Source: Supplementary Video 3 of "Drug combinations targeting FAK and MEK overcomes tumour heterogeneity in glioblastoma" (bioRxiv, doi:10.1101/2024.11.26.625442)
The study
The authors test drugs that block two kinases, FAK (inhibitor VS4718) and MEK (inhibitor trametinib), alone and together, on glioblastoma cells in flat culture, in 3D spheroids and in mice.

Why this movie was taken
It is one of four videos of the 3D spheroid invasion assay. About 2000 human glioblastoma cells per well form a single spheroid over 3-4 days in a U-bottom plate; it is then overlaid with Matrigel and treated. The conditions are DMSO (vehicle), trametinib, VS4718 or both drugs; the text does not say which one this video shows, nor which cell line. Single panel, transmitted-light greyscale (IncuCyte S3, Phase + Brightfield, 10x objective), no fluorescent marker. The methods give one image every 3 h over 12 days; the file has 121 frames, so the exact interval and time span here are unsure. No clock or scale bar is visible in the frames supplied.

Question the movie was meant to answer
How do the spheroid core and the area of cells outside it change over time in this treatment condition?

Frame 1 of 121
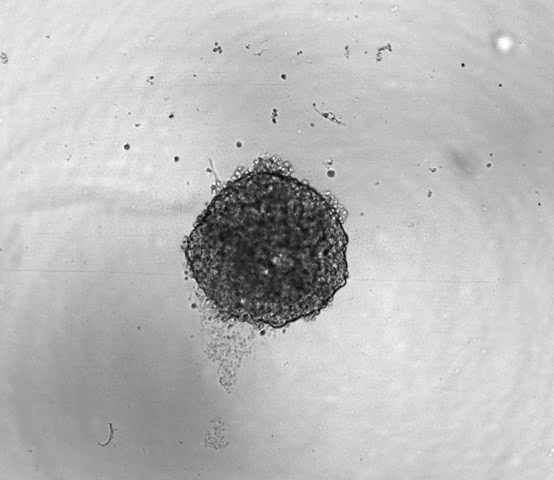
The glioblastoma cells have assembled into one compact spheroid and have not yet begun to invade the surroundings in any organised way. They hold together through cell-cell adhesions and matrix they make themselves, and the tight, continuous outline suggests a cohesive surface under tension. The centre looks dark because many cell layers absorb and scatter light, so darkness alone does not show necrosis, although in other spheroids of this kind oxygen and nutrients fall toward the middle.

Matrigel offers the outer cells laminin and collagen IV. Integrins that bind these ligands normally activate FAK, which drives adhesion turnover and traction, while MEK activates ERK to support proliferation, survival and motility. The assay asks whether cells leave the core and spread, or whether the core grows, shrinks or breaks up, when one, both or neither kinase is blocked; the condition here is unknown.

For now, small clusters of rounded cells cling loosely to parts of the rim, probably poorly incorporated or shed cells. One thin process beside the rim may be an early protrusion or a fibre. The few isolated cells, one of them elongated, and the fine granular material next to the spheroid are already present, so they are probably leftovers from seeding and debris rather than invasion.

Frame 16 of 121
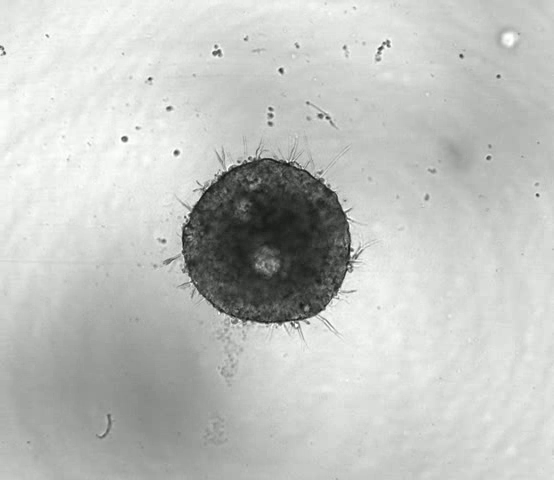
The spheroid has tightened into a smoother, rounder body, and its outer cells have begun probing the Matrigel. Compaction came first: the angular outline rounded up and most loose cells at the rim were lost from view, probably pulled in by cell-cell adhesion and actomyosin tension, or shed. The core then widened slightly, which could reflect proliferation, flattening or swelling.

A few fine spikes appeared partway through the interval, and they now radiate from most of the circumference. Some have a spindle-shaped cell body at their base, so these cells are probably using integrin-anchored, actin-rich protrusions to grip matrix and pull outward. Few cells have clearly left, so this is early invasion. Protrusion alone does not reveal the treatment, because cells can extend processes with FAK or MEK inhibited.

Two paler patches have become distinct inside the core. They may be thinner regions, small cavities or areas of cell loss; transmitted light cannot separate these. The isolated cells farther away have hardly changed, supporting their reading as leftovers.

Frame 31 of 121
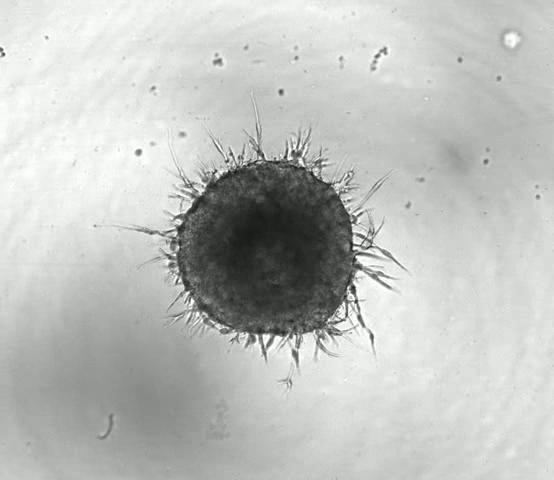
The outer glioblastoma cells have moved from probing the Matrigel to invading it. At first only thin spikes lengthened; later, spindle-shaped cell bodies emerged behind them, and the rim now carries a radial fringe of elongated cells, most still touching the spheroid. One branched cell beyond the lower rim appears detached. This looks like mesenchymal migration, in which a leading process grips matrix and actomyosin then pulls the body and nucleus forward.

The cells are probably also hauling the gel inward: loose cells and debris around the spheroid shifted toward it, mostly in the later part, with nearby ones moving far more than distant ones. That graded drift fits traction on a shared matrix better than active migration.

The core widened slightly while its pale patches faded, perhaps through thickening or cell rearrangement, though a focus change could contribute. Whatever the treatment, invasion is not prevented at this stage, but its rate cannot be judged without a control.

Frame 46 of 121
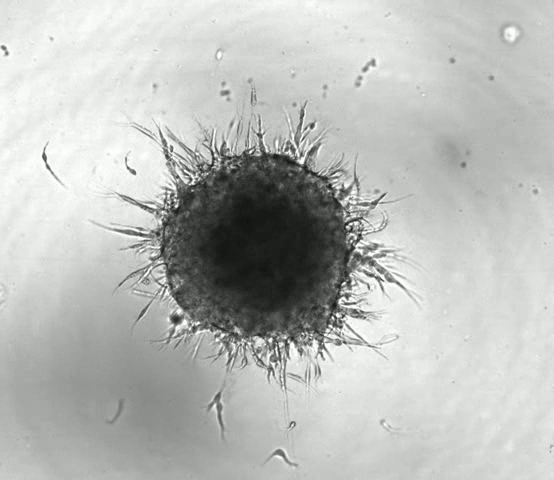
The glioblastoma cells have progressed from a mostly attached fringe to true dispersal, with single cells now migrating clear of the spheroid. Two cells beyond the lower rim moved outward early, then slowed and became compact, while later cells passed near them. Another, first visible just outside the left fringe midway through, travelled farther away and stretched into a spindle. Switching between rounded, branched and elongated forms suggests repeated cycles of protrusion, adhesion and release, though compact cells could also be stressed.

More cells have meanwhile filled the rim, making the fringe longer and denser. Debris near the spheroid kept shifting inward and some merged with the fringe. Distant debris on several sides, which had barely moved before, now also crept inward by roughly a tenth of the core's width, so the pull on the gel, probably traction by the invading cells, is reaching farther.

The core widened by about 7%, so cell exit has not visibly depleted it; proliferation may offset the loss. Its centre darkened and its outer zone became mottled, consistent with thickening or cell death, which this contrast cannot separate. Whatever the treatment, migration and detachment continue.

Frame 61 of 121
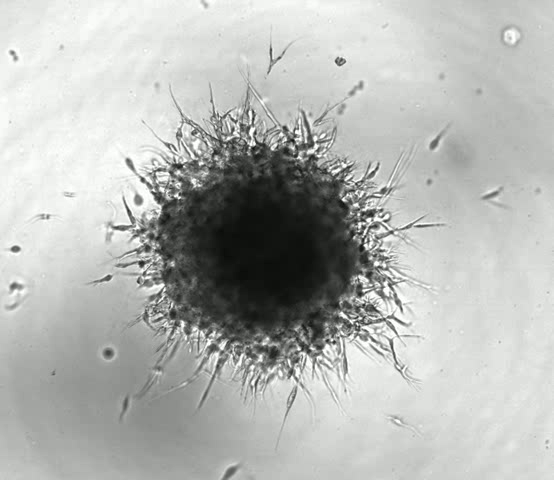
The invasive fringe is turning into a crowded, multilayered zone, and the spheroid's sharp border is dissolving into it. Rounded and spindle-shaped cells packed the lower rim first, then much of the circumference by the end. The core widened by a little under a tenth and darkened, so outward supply still matches or exceeds loss, probably through proliferation, with cells above and below the focal plane adding to the shadow. The round bodies could be dividing, dying, or elongated cells seen end-on.

Dispersal now reaches more sides. A branched cell beyond the upper rim advanced early, then nearly stalled; a neighbour also left, stayed compact and ended granular, perhaps stressed or dying. Two cells cleared the right side later. Below, three cells reached the field edge, and one of them was a cell that had earlier looked compact and stalled, so a compact shape did not mean the end of movement.

Not every cell goes outward. The spindle that had travelled farthest on the left turned back, crossed about half a core width toward the spheroid in some ten frames, and ended rounded beside the fringe. It moved many times farther than the passive material next to it, so it was probably crawling back rather than being carried. Debris all around, near and far, kept drifting inward, as expected if traction on the gel is growing. Whatever the treatment, it has not halted invasion.

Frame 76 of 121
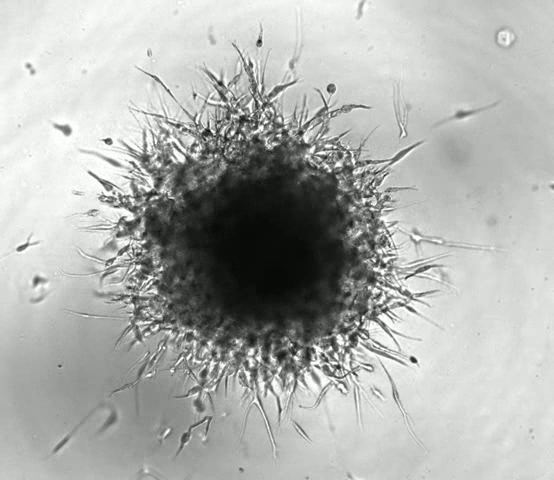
The glioblastoma cells are now mainly expanding the invasive zone rather than the compact core. The fringe lengthened most above the spheroid and along its left side, and the spheroid with its fringe became about a sixth wider, while the dark central zone broadened by only 5-8% as its outer part grew more mottled and its edge harder to define. Probably outer cells are loosening and moving out about as fast as division replaces them, though overlying cells obscure this and could account for the small widening.

Single-cell dispersal continues: one cell reached the field edge on the right and another left below. Below and to the left, a round cell elongated, moved outward and bent into a curve. The two ends of that curve then became separate bodies that drew apart and ended joined by a thin process, suggesting division or two overlapping cells.

Migration is not steadily outward. The branched cell above the spheroid moved inward together with its compact neighbour, fastest in the middle of the interval, until the fringe reached it. Their shared path favours being carried by contracting gel over independent reversal. A spindle at the upper right advanced, then slipped back slightly. Cell positions therefore combine crawling with matrix pull, and invasion still has not stopped.

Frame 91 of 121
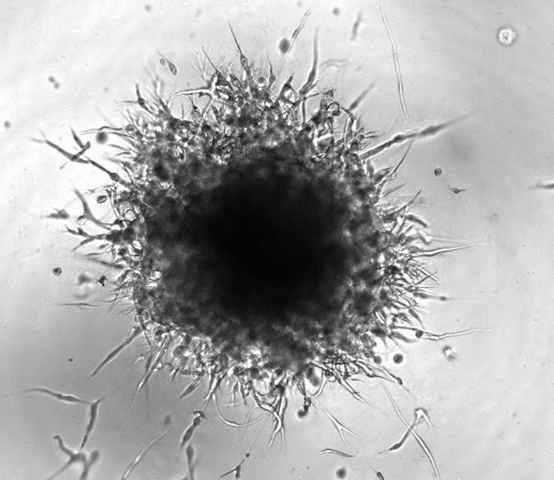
Invading glioblastoma cells appear to be dividing out in the matrix as well as migrating through it. Below and to the left, a spindle rounded into a sphere for a single frame and was then replaced by two joined bodies that elongated. Beside the linked bodies noted earlier, another cell did the same, giving two joined cells that branched and drew apart. Rounding this brief followed by a pair fits mitosis, which normally keeps a cell round for about an hour, although no nuclear marker confirms it. Their probable offspring and neighbours form a group of elongated, branching cells that end up tip to tip, perhaps following one another's tracks or adhering. Dispersal is strongest on this side, though one branched cell on the left also migrated out of view, and the fringe elsewhere thickens more than it lengthens.

Other rounding lasts longer. At the upper left, a tapered cell rounded up early, stayed round to the end and was carried to the fringe, which suggests stress, death or arrest. A smaller cell crawled out and rounded up beside it for about five frames; one of the pair's bodies then spread into a branched form, so prolonged rounding can be reversible.

The spindle at the upper right slid slowly inward as fringe cells extended along the same line to meet it, so gel contraction and outward crawling probably both closed the gap. The dark core and its mottled surroundings broadened slightly, with inner fringe cells probably packing against it.

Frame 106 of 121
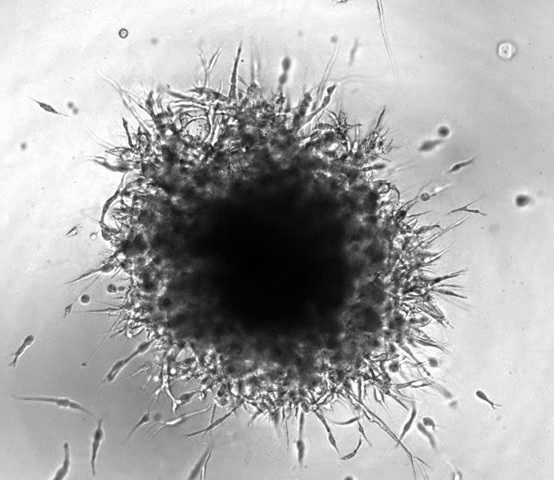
The glioblastoma cells are now dispersing as single cells on nearly every side, but the fringe as a whole has almost stopped advancing. Its outer reach grew by only a few per cent and levelled off, while the dark central zone kept widening by about 7%, probably because fringe cells are packing and multiplying inward of their own tips as well as because the core grows.

At the upper left, a tapered cell crawled outward early, stopped, and then alternated between tapered and round; another left the fringe nearby as a spindle. Later, cells also cleared the right and lower-right fringe.

Cell shape looks reversible. A cell on the left that had become compact and round put out a process, stretched into a spindle and migrated away without any second cell appearing, so its rounding was a pause rather than division or death. Conversely, a cell entering from the right shortened and rounded, showing that movement is not only outward.

At the upper right, the joined spindles pulled free of the fringe, and two bodies later separated, one of which became round; these could be the two original cells or division products. Despite a small field shift, debris above and to the left still converged on the spheroid, consistent with continued traction. Invasion persists under this unknown treatment.

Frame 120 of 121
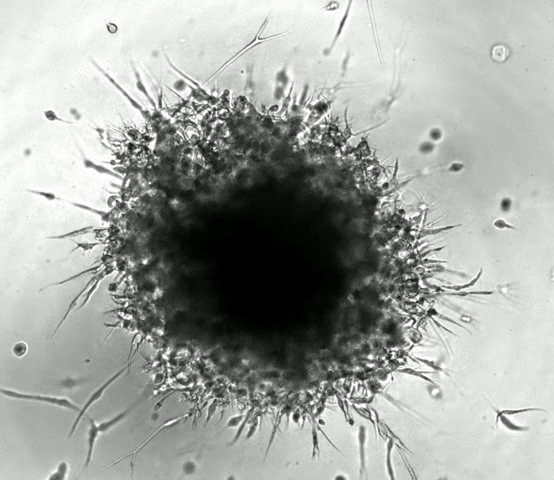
The glioblastoma cells keep invading, but more of them are giving up the elongated form, and the inner fringe is packing into a granular mass of rounded cells. At the upper left, overlapping spindles progressively gave way to round bodies, and the opening between them shrank. Crowding, division, stress or death could explain this. The outline of the invasive zone did not grow, while the dark central zone widened by about 6%, so cells are accumulating inside the existing territory.

Several dispersed cells also lost their motile shape. A spindle at the lower left rounded early and stayed round, and one at the upper right became compact. One cell on the right stretched and moved outward, then pulled in its long processes late and stayed where it was. Another at the lower right grew two long arms but hardly advanced, as if competing protrusions stalled it.

Other cells still invade: a forked cell stretched out above the fringe, and a spindle emerged late on the left. Passive-looking bodies on opposite sides still drifted inward, consistent with continuing gel traction.

The core persists and dispersal of single cells has not stopped, although the fringe as a whole no longer advances. This movie alone cannot show whether a drug or simple crowding causes that plateau.

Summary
The glioblastoma spheroid acts as a cohesive reservoir that feeds invasive cells into Matrigel. Cells probably use integrin-anchored protrusions and actomyosin to pull themselves outward, while division, apparently seen in a few dispersed cells, probably replaces those that leave. Frames give the safest timing; the stated protocol implies about 2.4-3 h per frame, if sampling was even.

The spheroid first compacted and sent out fine spikes by frame 16 (about 1.5-2 days). Spindle-shaped cells then formed a radial fringe by frame 31 (3-4 days), and single cells dispersed clearly by frame 46 (4.5-5.5 days). By frame 61 (6-7.5 days), a crowded, multilayered zone had blurred the original border. Single cells kept dispersing on most sides, while debris and some cells were drawn inward, but the outline of the whole invasive zone stopped growing near frame 100. By frame 120 (12-15 days), rounded cells packed the inner fringe. The core never visibly broke up.

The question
The core shrank about 3%, then was about 12% wider by frame 31 than at frame 1 and 20% wider by frame 46. After about frame 61, overlying cells hide its edge; the dark zone kept widening to the end, but core growth cannot be separated from packing around it. The area of outside cells rose from almost nothing to a broad zone by frames 61-91, then levelled off from about frame 100. Cells leaving the field make dispersal an underestimate. Neither compartment clearly regressed.

The three sister movies give a comparison, with one spheroid each and no labels in the material available. In Video 1, the probable vehicle control, the core roughly doubled in width and the outside area was still rising at the end. In Video 4 the core hardly grew and the outside area rose, then shrank, which fits the paper's description of the drug combination. Here the outside area kept pace with Video 1 until about frame 61-71 although the dark zone was smaller, then fell behind. Video 2 shows a core of similar size with far less invasion. This spheroid therefore probably received a single drug, with core growth restrained more than early invasion. That pattern does not tell trametinib from VS4718; in other glioblastoma cultures trametinib cut proliferation yet could increase invasion [PMC7198577].

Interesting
First, debris moved toward the spheroid while cells crawled outward (frames 16-120), nearby pieces first and distant ones from about frame 31. Invading cells probably contract the gel, so displacement from the core would understate migration. In collagen, glioblastoma spheroids can also draw matrix in before cells leave, through surface tension [PMC11069407]; here most of the drift followed the growth of protrusions, which favours traction. Beads in the gel, with and without the myosin inhibitor blebbistatin, would test it.

Second, rounding had more than one meaning. Two dispersed cells were round for a single frame and then became pairs (frames 77-82), probably divisions in the matrix, so invading and proliferating do not exclude each other here. Other cells stayed round for several frames and then moved again, and some never recovered. Confidence is moderate because images are hours apart. Faster imaging with nuclear, ERK-activity and caspase reporters would separate these states.

Third, rounded, granular cells accumulated in the inner fringe (frames 106-120) while the outline stood still. Crowding, proliferation, death or a change in migration mode could produce this. Optical sections stained for Ki-67, cleaved caspase-3 and phospho-FAK could distinguish these.

